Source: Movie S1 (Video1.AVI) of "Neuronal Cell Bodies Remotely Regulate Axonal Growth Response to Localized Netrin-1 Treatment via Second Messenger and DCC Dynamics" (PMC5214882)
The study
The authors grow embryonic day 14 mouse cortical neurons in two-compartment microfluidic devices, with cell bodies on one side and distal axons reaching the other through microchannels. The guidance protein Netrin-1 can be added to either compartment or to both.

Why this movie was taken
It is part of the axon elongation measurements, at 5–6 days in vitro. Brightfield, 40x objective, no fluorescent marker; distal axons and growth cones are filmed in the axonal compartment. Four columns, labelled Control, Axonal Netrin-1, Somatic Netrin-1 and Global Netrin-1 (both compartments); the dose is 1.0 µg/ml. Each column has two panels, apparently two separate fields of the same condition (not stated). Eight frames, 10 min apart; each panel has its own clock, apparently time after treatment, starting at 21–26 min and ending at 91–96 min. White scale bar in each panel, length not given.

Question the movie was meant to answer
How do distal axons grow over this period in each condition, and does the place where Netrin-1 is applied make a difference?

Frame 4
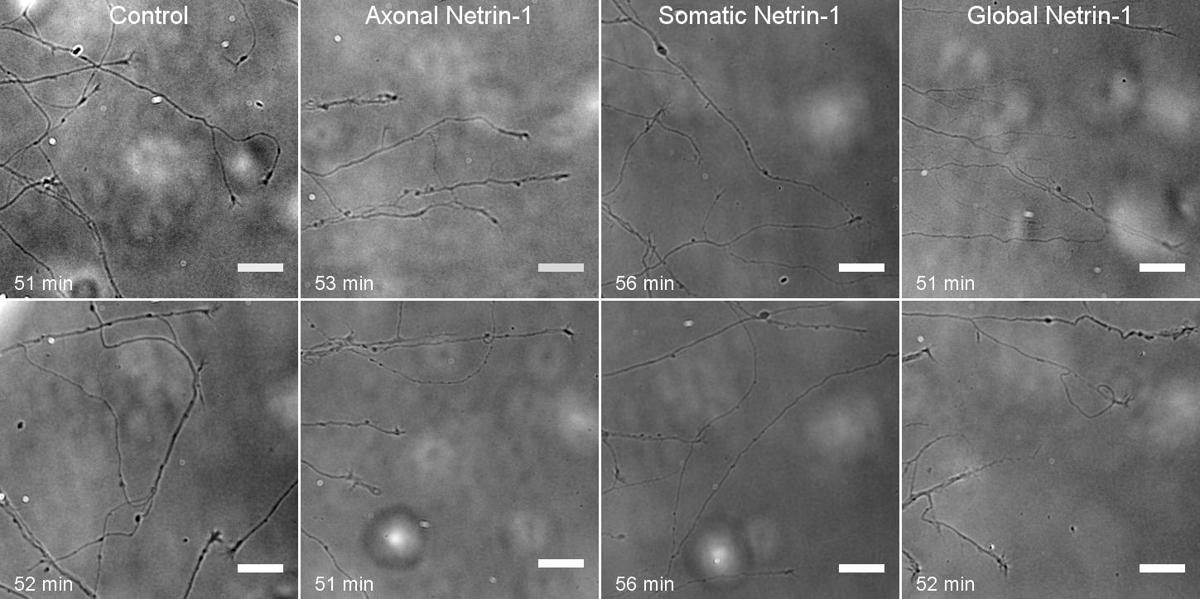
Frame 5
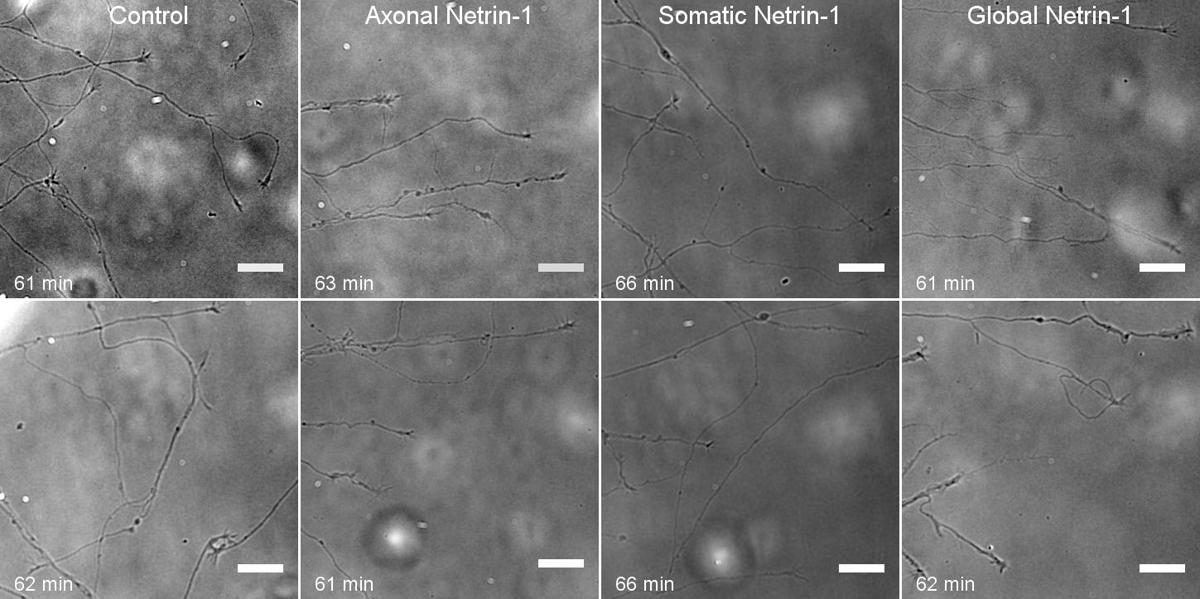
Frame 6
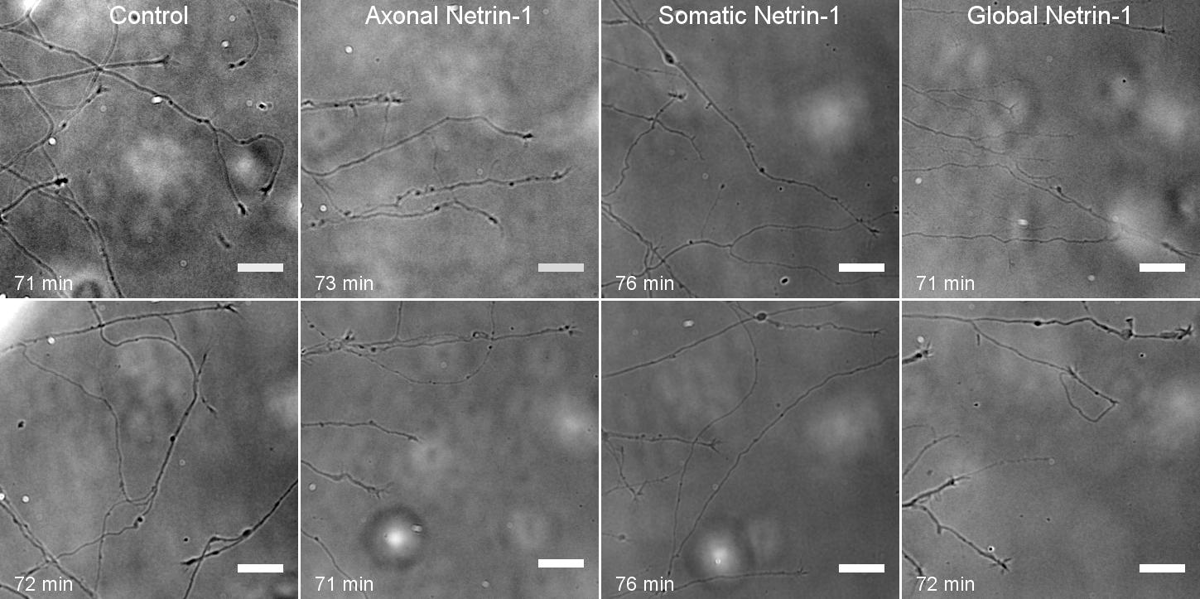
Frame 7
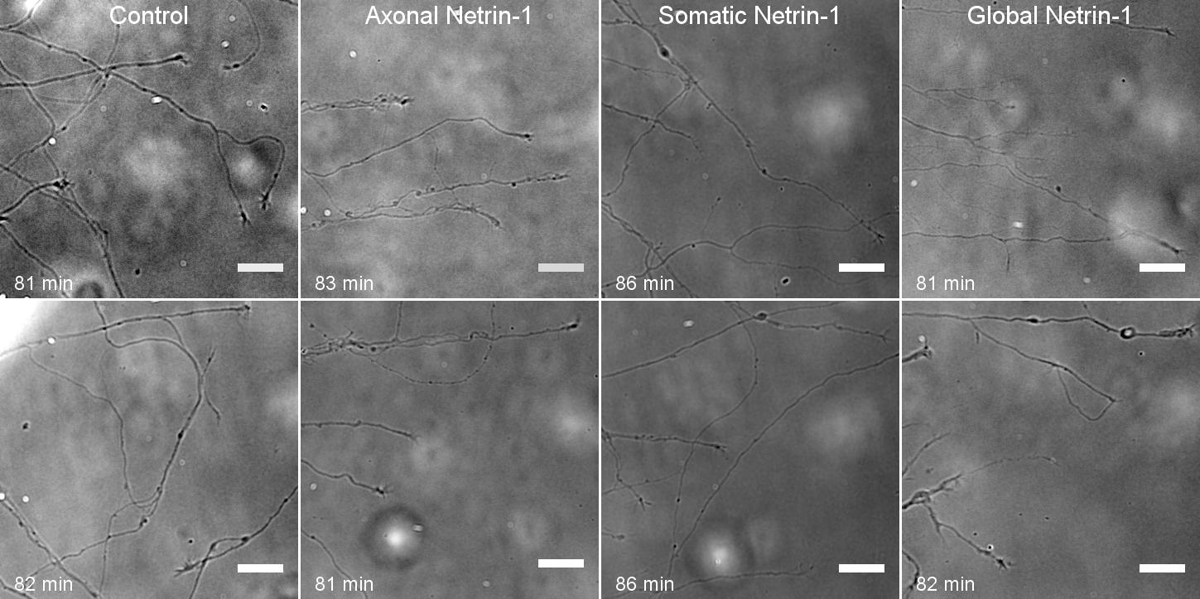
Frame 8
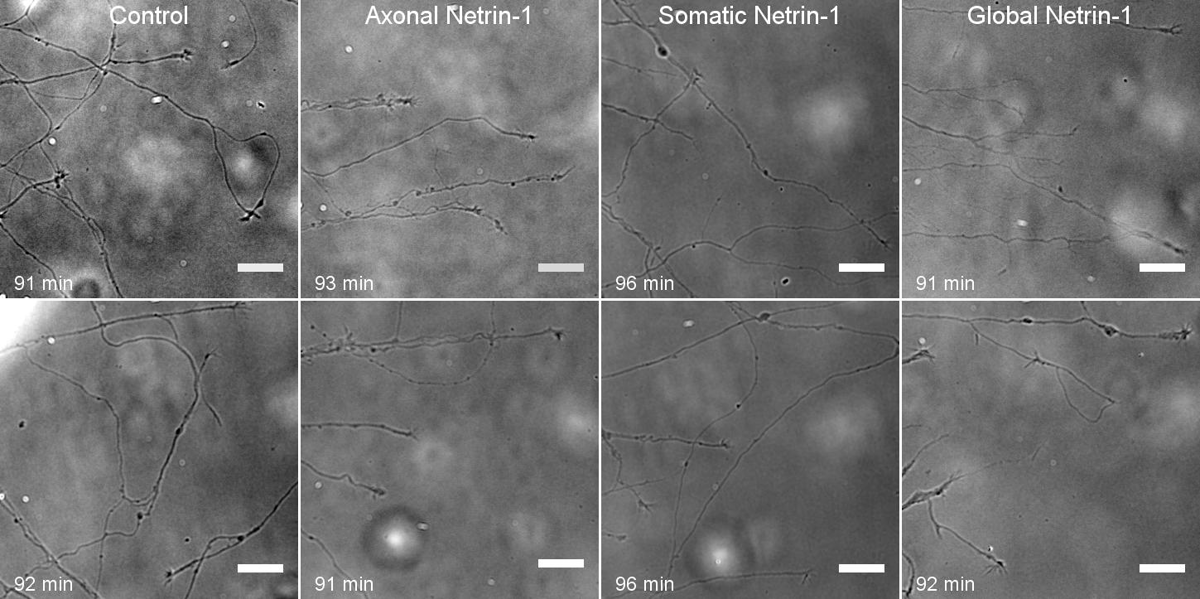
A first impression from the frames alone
An axon tip apparently reverses and grows back along its own shaft. In the frames, the distal shaft bows and coils (42-52 min), and the coil opens into an arc whose fine end crosses the straight strand (62 min). The original tip then shrinks to a spike while a splayed, cone-like structure appears back on the straight strand (72 min). That structure moves about 0.4 scale bar toward the axon's origin in each of the next two intervals, while the loop behind it keeps its outline. Growth cones are known to turn and to follow axons, but a cone using its own shaft as a return track in uniform guidance protein is not predicted by the background. Inference: a cone stalled on the substrate but still supplied with membrane and microtubules may redirect onto the most adhesive surface available, its own shaft. Alternatives are a second axon hidden on the first, a new collateral, or a backward-moving swelling.

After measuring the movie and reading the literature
A stalled nerve tip doubles back along bundle
In one filmed mouse nerve fibre, the tip stayed put for half an hour while the fibre behind it lengthened, bowed and coiled; a crawling tip then appeared on a neighbouring strand and moved back toward where the fibre came from.

What cannot be tested comes first: there is one event, no label shows which neurite owns the cone, and frames are 10 min apart.

A growing axon is led by its growth cone, which normally moves away from the cell body. In one axon of the Global Netrin-1 lower field the cone ends the movie moving the other way. It is the only full reversal I noticed by eye in the eight panels.

At 22 min two strands leave a common bundle at a Y-junction, a faint straight one and a darker one that loops out, and both meet at one tip. From 22 to 52 min the tip moves at most 0.12 scale bar per interval, while the looped path lengthens from 111 to 153 px and bows into an S and then a coil. At 62 min a wedge with a side filopodium lies on the straight strand while filopodia remain at the old tip. By 72 min the old tip has faded from 194 to 19 units and a splayed cone sits on the strand. It then moves 0.49 and 0.32 bar toward the origin, with long filopodia at 92 min. The strand behind it is darker than before, though weakly so by 92 min. Drift is under 1 px. The observation stands.

The interpretation stands in part. The straight strand is present before any reversal and is separate from the loop's shaft, so the first part of the return runs beside another neurite or branch. Only past the Y-junction, at 82-92 min, does the cone lie on a bundle that should include its own shaft. Movement of the original tip is my preferred reading (about 65%). A new cone sprouting where the coil touched the strand is a serious rival (about 20%): old-tip filopodia persist at 62 min, and path length stalls or dips at 62-72 min. A hidden second axon is less likely, and a swelling does not fit the filopodia.

Cause is untested. A small coil in an Axonal Netrin-1 panel was not followed by a reversal, and cones climb on other axons in Control, so using neurites as tracks is ordinary. Nothing here bears on Netrin-1.

The paper plots mean rates only; Figures 1, 2 and 8 and the supplement show no such event. The nearest opened paper describes shaft zippering and loops; a review mentions U-turns in narrow channels. I count this as a new case of a known kind. Sparse labelling with frames every 10-30 s would settle it.

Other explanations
1. A new cone or collateral sprouts where the coil touched the strand while the old tip fades (about 20%). For: at 62 min wedge and old-tip filopodia coexist, and the tip-still-distal length (175 px) is as plausible; fading of the old tip fits this too. Against: no spare distal branch is resolved later, though one could hide in the strand.
2. The cone belongs to a different axon hidden in the strand (about 10%). For: two strands from the start; a spike persists at x about 1118, perhaps the straight neurite's own end. Against: no cone-like structure is seen on the strand near the loop in frames 1-4 (peak 19-27 against 41-54 in frames 7-8), and the old tip fades as the cone appears.
3. A backward-moving swelling (about 3%). For: swellings move on the thick upper axon in this field. Against: filopodia at 72 and 92 min and a darker strand behind. The round body at (1097, 393) at 72 min may be a swelling but is separate.
4. Passive release of slack alone (about 2%). It may account for much of the 64 px jump between 52 and 72 min, not for later steps with filopodia ahead.
Drift, focus or splicing: not supported.

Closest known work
Nearest opened: PMC5478281 (passages): shafts of mouse olfactory axons zipper and unzip under tension and form loops. Same: shafts joining, moving Y-junctions, loops. Differs: shaft dynamics, no cone reversing.
PMC4515553 (passages; review on mechanics of axon growth): turning frequency falls with angle; in narrow channels only a U-turn is possible. Same: large-angle turns. Differs: physical guidance, no neurite as return track.
PMC6445017 (passages): turning of hippocampal cones in netrin-1 gradients. Differs: gradients and mean angles; no reversal along a neurite found.
PMC5214882 (source, opened): mean rates only.
PMC10875621 (abstract only): DCC-netrin adhesion clutch.
Left as new: one filmed sequence of stall, coil and return along a neighbouring strand. Established knowledge, not tested here: growth cones readily follow other neurites in either direction.

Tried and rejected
Drift, splicing and duplicate frames: rejected. Backward swelling alone: rejected by filopodia and darker trail. 'Own shaft as the whole return track': rejected for the segment between the loop's ends, because the straight strand predates the reversal and the loop's shaft stays separate. A thick tip receding at lower left of the same field while a thin process stays ahead is withdrawal along a strand, not a turn, and was not counted. Counting neurites by darkness: only before/after change is usable; brightfield darkness is not additive. Conversion to µm: not made. Ten literature searches gave no direct match.

